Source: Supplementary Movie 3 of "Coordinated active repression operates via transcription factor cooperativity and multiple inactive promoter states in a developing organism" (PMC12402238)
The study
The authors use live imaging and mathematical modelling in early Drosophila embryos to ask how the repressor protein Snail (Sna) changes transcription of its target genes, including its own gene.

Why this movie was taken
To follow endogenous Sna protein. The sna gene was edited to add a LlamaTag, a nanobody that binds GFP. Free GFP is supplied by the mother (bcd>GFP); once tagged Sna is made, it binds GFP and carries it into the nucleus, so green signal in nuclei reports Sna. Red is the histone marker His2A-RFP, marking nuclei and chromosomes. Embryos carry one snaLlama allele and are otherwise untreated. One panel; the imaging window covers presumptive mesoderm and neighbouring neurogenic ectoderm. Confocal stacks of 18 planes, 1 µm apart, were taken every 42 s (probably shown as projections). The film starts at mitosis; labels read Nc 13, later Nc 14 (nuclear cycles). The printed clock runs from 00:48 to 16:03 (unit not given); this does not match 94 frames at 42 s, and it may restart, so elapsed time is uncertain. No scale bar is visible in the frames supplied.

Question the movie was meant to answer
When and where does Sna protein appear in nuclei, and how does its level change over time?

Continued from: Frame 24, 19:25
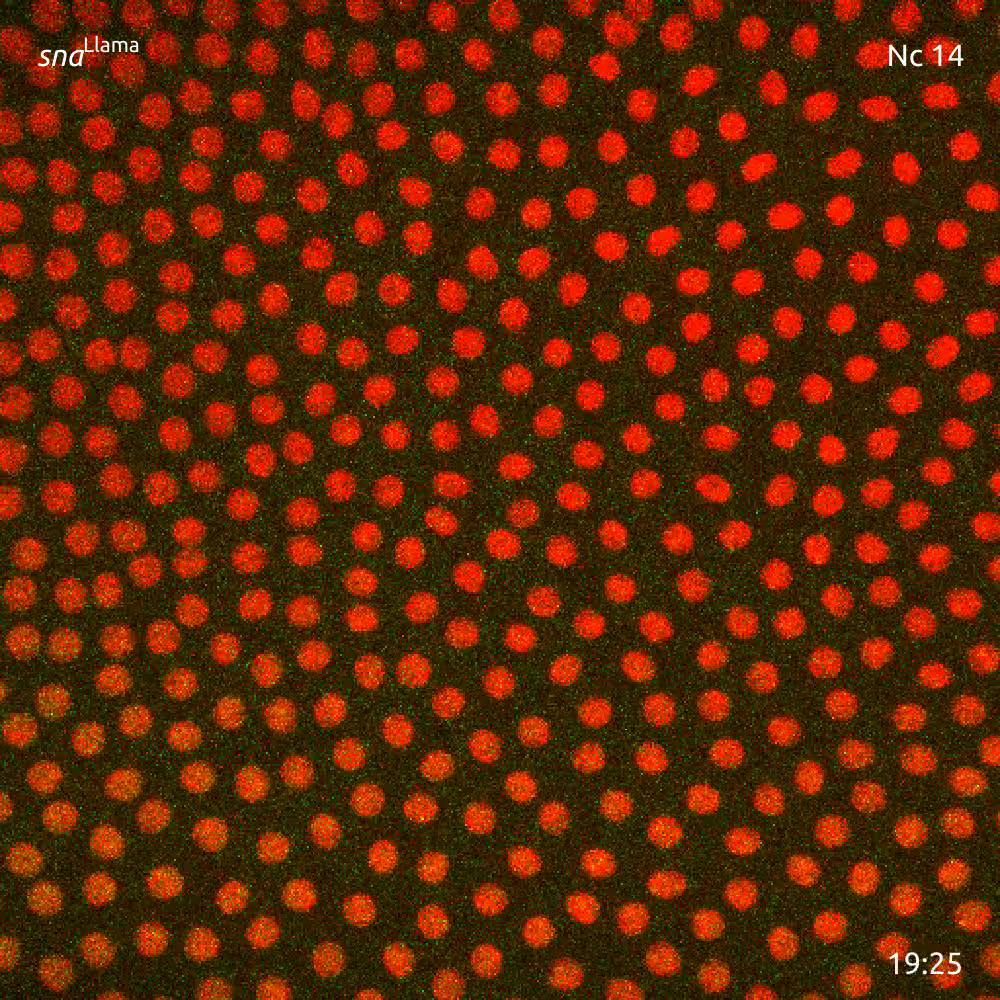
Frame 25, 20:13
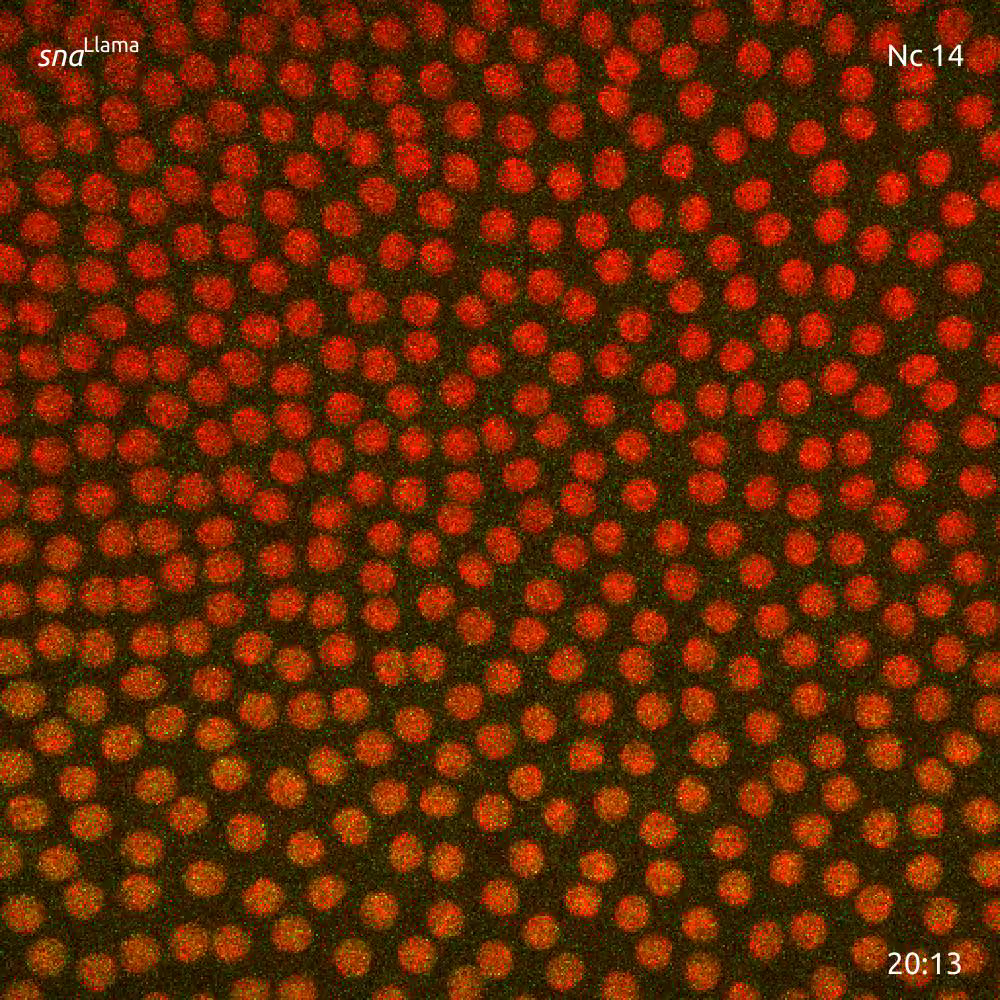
The embryo has brought its last-dividing nuclei into full cycle 14 interphase, and Sna keeps loading into nuclei on the presumptive mesoderm side. In the lagging ectodermal corner, nuclei that were compact and often oval one frame ago are now larger and rounder. Their His2A-RFP is dimmer and more grainy, as expected when import swells the nucleus and chromatin decondenses. Yet they gain little GFP, so the missing signal there is no longer explained by delayed nuclear reassembly. Those nuclei most likely have little tagged Sna to import.

On the mesoderm side, nuclear GFP rises by about a fifth and is most evident toward the leading flank, where nuclei have had longest to import. The cytoplasmic haze does not rise with it and still drains slightly, so continued re-import is probably the main source, with newly translated Sna starting to contribute. The domain still fades gradually into ectoderm, so a sharp border has yet to form.

The whole nuclear array also begins to flow: nuclei on the two mitotic flanks move toward each other, by up to about one nuclear diameter on the leading side, and ectodermal nuclei move toward the mesoderm. This is probably the recoil known to follow mitotic displacement.

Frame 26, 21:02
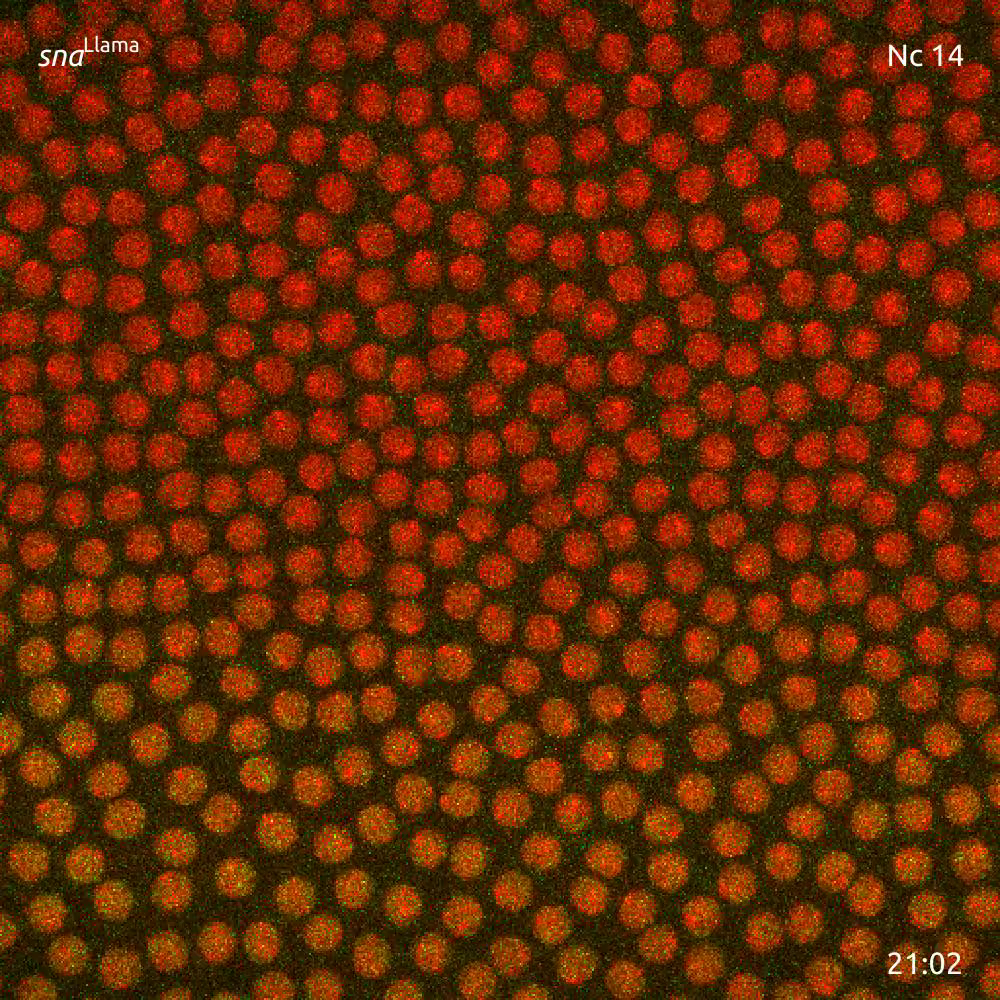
Cycle 14 nuclei keep importing Sna on the presumptive mesoderm side. Nuclear GFP rises slightly there, including in the later-dividing part, while most ectodermal nuclei gain little, so the domain still fades gradually without a sharp border. The step is too small to separate re-import from new synthesis.

Ectodermal nuclei that divided last now nearly match the rest in size and in dim, grainy His2A-RFP, so swelling and decondensation continue almost regardless of Sna.

The embryo is also shifting its nuclei collectively. Those on the leading mitotic flank move over half a nuclear diameter inward, nuclei on the opposite flank move slightly toward them, and ectodermal nuclei move toward the mesoderm, so the array packs closer. From other work, nuclei displaced by mitosis flow back afterwards through cytoskeletal and cytoplasmic forces; that is a likely cause here, although whole-embryo drift may contribute. Because neighbours move together, the Sna pattern travels with its nuclei rather than being scrambled.

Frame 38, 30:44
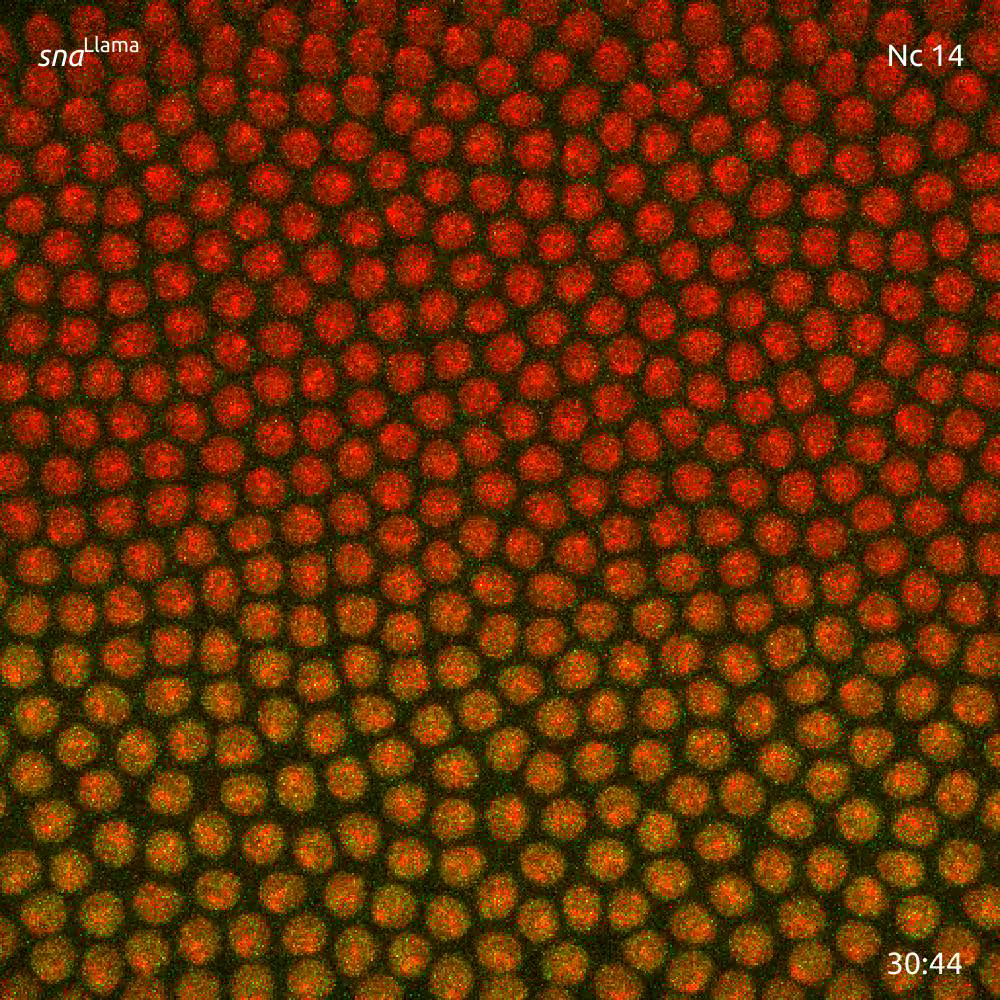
The embryo is holding and slowly building Sna in presumptive mesoderm nuclei as cycle 14 interphase lengthens. Nuclear GFP strengthens there by about 22:39, then climbs slowly: between 24:16 and 30:44 single interior nuclei gain roughly a tenth to a quarter over their local cytoplasm, and nuclei nearer the border gain somewhat more. By 30:44 more edge nuclei are clearly positive, but the transition still spans about five rows. The early rise probably completes re-import. In the study's *sna*-MS2 movie, another embryo, transcription foci are at their brightest in the comparable minutes, so the slow phase may be the lag while new mRNA is exported and translated. Balanced synthesis and turnover, including Sna's known negative feedback on its own gene (PMC12135202), could also slow it.

Nuclei in both territories enlarge slightly and space more evenly, closing the gaps left after mitosis. Cytoskeletal repulsion between neighbours is a likely cause. His2A-RFP, smooth and grainy earlier, gathers into bright central patches from about 29:07. These are probably heterochromatin clustering into chromocentres, known at this stage, and they form regardless of Sna.

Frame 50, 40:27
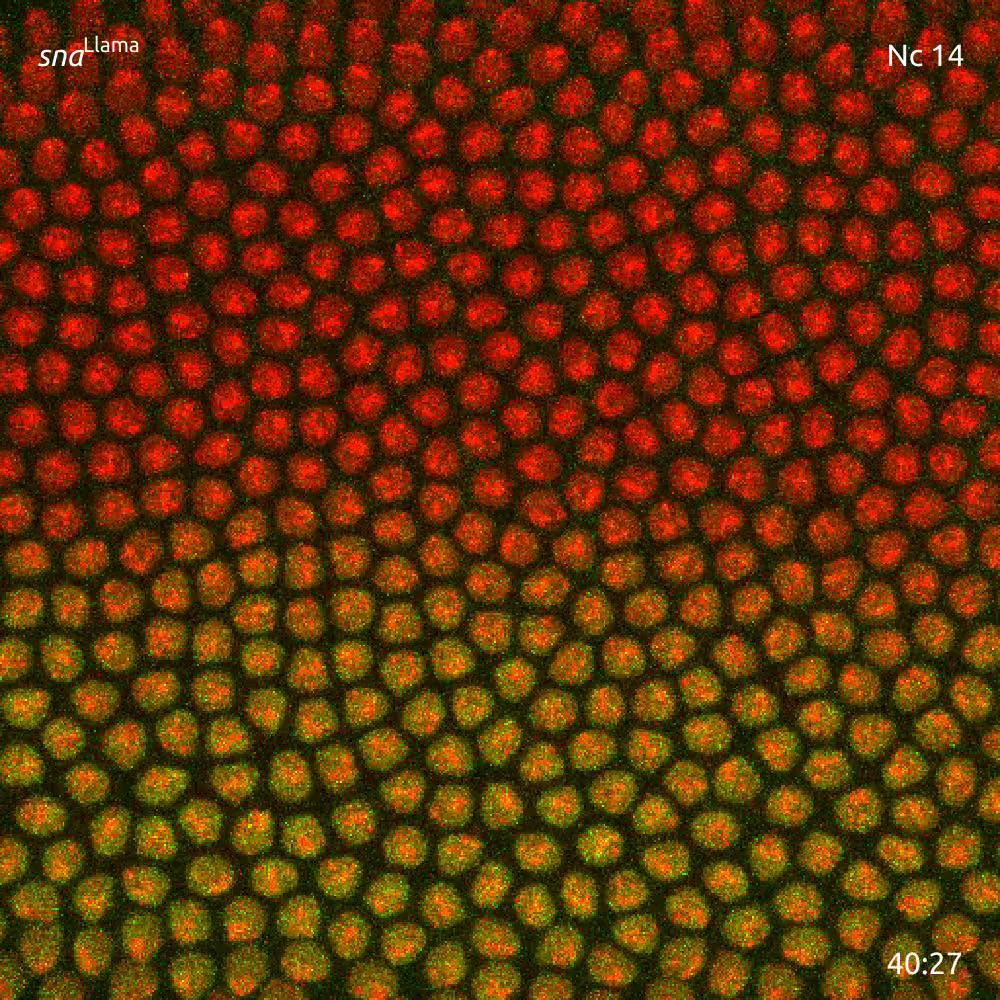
The presumptive mesoderm is now clearly building up Sna, and the edge of its domain is becoming defined. Nuclear GFP is already stronger by 32:22 and by 37:13 is about half as high again as at 30:44, then changes less. This comes well after nuclear reassembly, so it probably reflects Sna translated from mRNA made earlier in cycle 14, outpacing turnover. In the study's *sna*-MS2 movie, another embryo, transcription foci are already fading at the comparable time, so protein can climb while transcription falls; self-repression, shown genetically at the proximal enhancer (PMC12135202), could be part of that fall. The renewed rise also argues against free GFP having run out during the earlier slow phase.

Along one flank, nuclei that were weak at 30:44 become positive almost in place, while ectodermal nuclei a row or two beyond stay low. Local accumulation, rather than nuclear sorting, therefore sharpens the border, now about four rows deep. Dorsal–Twist cooperation could make *sna* switch-like, as known from other work. On the other flank the transition remains broader.

His2A-RFP stays gathered in central patches. Nuclear GFP is no weaker over them than elsewhere in the nucleus, so this view gives no sign that Sna avoids compact chromatin, though a projection would blur a thin exclusion zone.

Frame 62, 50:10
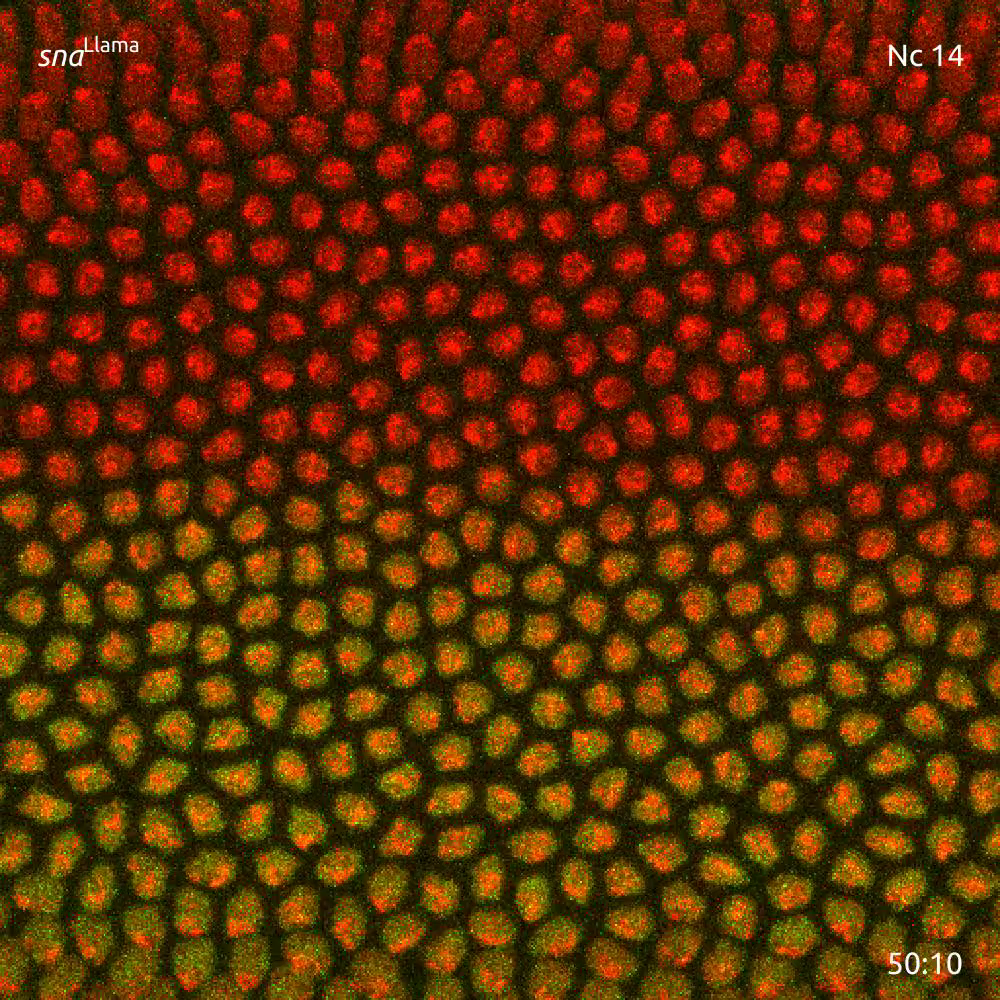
The embryo is sharpening the mesoderm border by bringing its edge nuclei up to the Sna-positive state. Nuclei about one row outside the earlier edge gain GFP almost in place, while their ectodermal neighbours gain only a trace. The flank that lagged now catches up, narrowing its broader transition. Interior nuclei do not rise with them: their GFP slips by about a tenth between 40:27 and 46:55, then levels or recovers slightly. His2A-RFP in the same nuclei does not dim and edge nuclei gain at the same time, so this is not general bleaching. Turnover may briefly exceed synthesis there, as self-repression would predict, but the nuclei are also changing shape and depth, which could lower the projected signal.

Nuclei in both territories gradually narrow in cross-section, leaving wider gaps, while those at the curved margins look longer where they are seen obliquely. This fits the apical–basal elongation known to accompany cellularization, driven by microtubules and lamina growth, rather than simple shrinkage. In several margin nuclei the His2A-RFP patches lie toward the outer end, consistent with known apical clustering of centromeric heterochromatin. Mesoderm nuclei also become more irregular, perhaps from local cytoskeletal forces; invagination is not visible.

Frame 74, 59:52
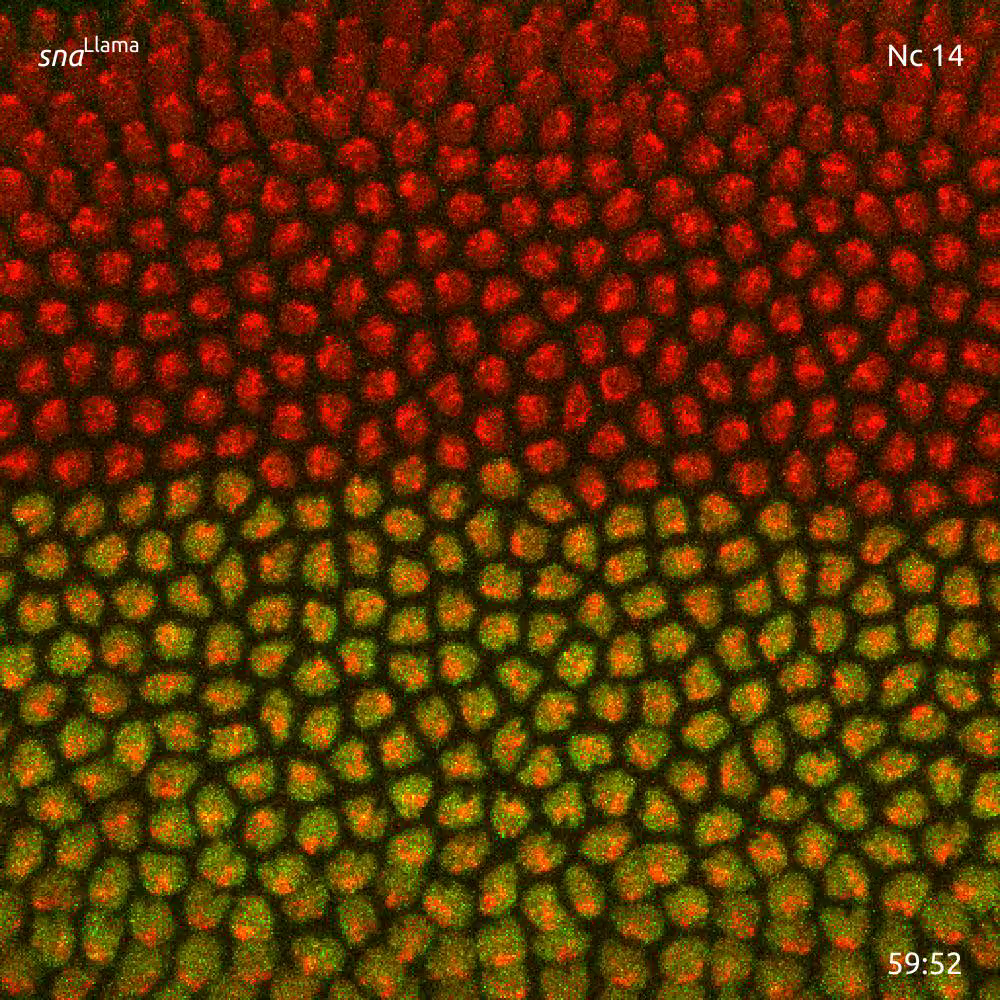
The embryo is turning its graded Sna domain into an almost one-nucleus-wide boundary. Nuclei in the outermost mesoderm row strengthen in GFP gradually and mostly in place, nearly matching the interior. The ectodermal row beside them does the opposite: its faint GFP, highest around 50:10–53:24, drops by about a third by the end, while ectoderm farther out does not change. A few edge nuclei remain intermediate. Neighbouring nuclei are thus diverging toward high or low Sna. Cooperative Dorsal–Twist activation, and positive feedback suggested through the distal *sna* enhancer (PMC12135202), could hold one state, while decay without new synthesis would clear the other. Forming membranes, unlabelled here, could also limit exchange between neighbours.

Interior nuclei gain GFP again, by roughly a fifth from their low before 50:10, passing their earlier peak in most places. Synthesis or import therefore still exceeds turnover, and self-repression, if acting, does not hold the level constant.

Mesoderm nuclei near the margin away from the border look broader and more crowded, with bright chromatin kept to one side. This may be elongated nuclei seen obliquely, or early tissue reshaping; no furrow is visible.

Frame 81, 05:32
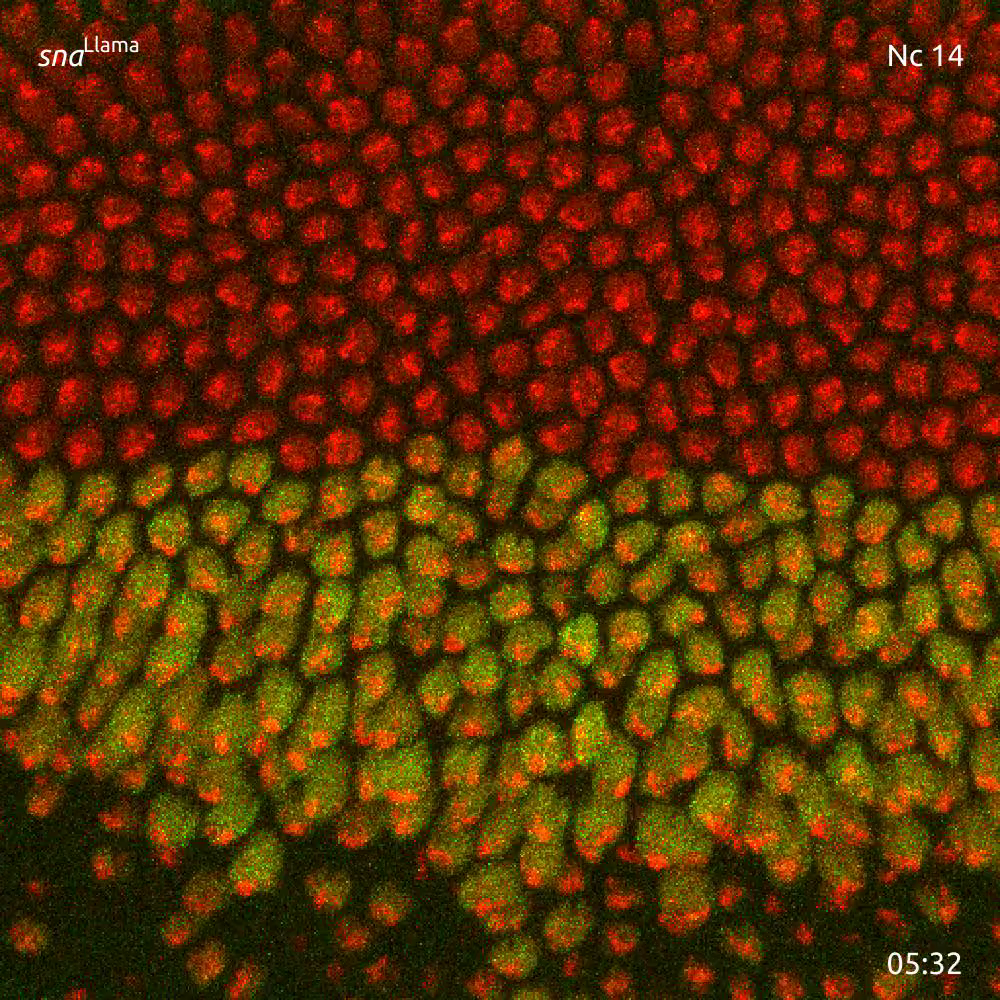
The embryo has begun folding its mesoderm inward: Sna-positive cells are forming the ventral furrow. The clock has passed the hour, so this took under six minutes. The reshaping suspected earlier was probably the first sign. Mesoderm nuclei away from the border look longer from about 02:18, and by 03:55 those probably nearest the ventral midline sink below the imaged depth, sooner at one end than the other. The dark gap is therefore lost tissue depth, not lost Sna; the scattered His2A-RFP patches there are probably the apical heterochromatin ends of deeper nuclei.

Many remaining nuclei tilt, with bright chromatin toward the gap, as expected if apices are pulled to the midline. From other work, Twist and Sna drive this through Fog/T48–Rho signalling and apical myosin, unlabelled here; constricting apices push nuclei basally.

Ectodermal nuclei stay rounded and low in GFP, and the sharp border holds. Overlapping nuclei now make interior Sna levels hard to compare.

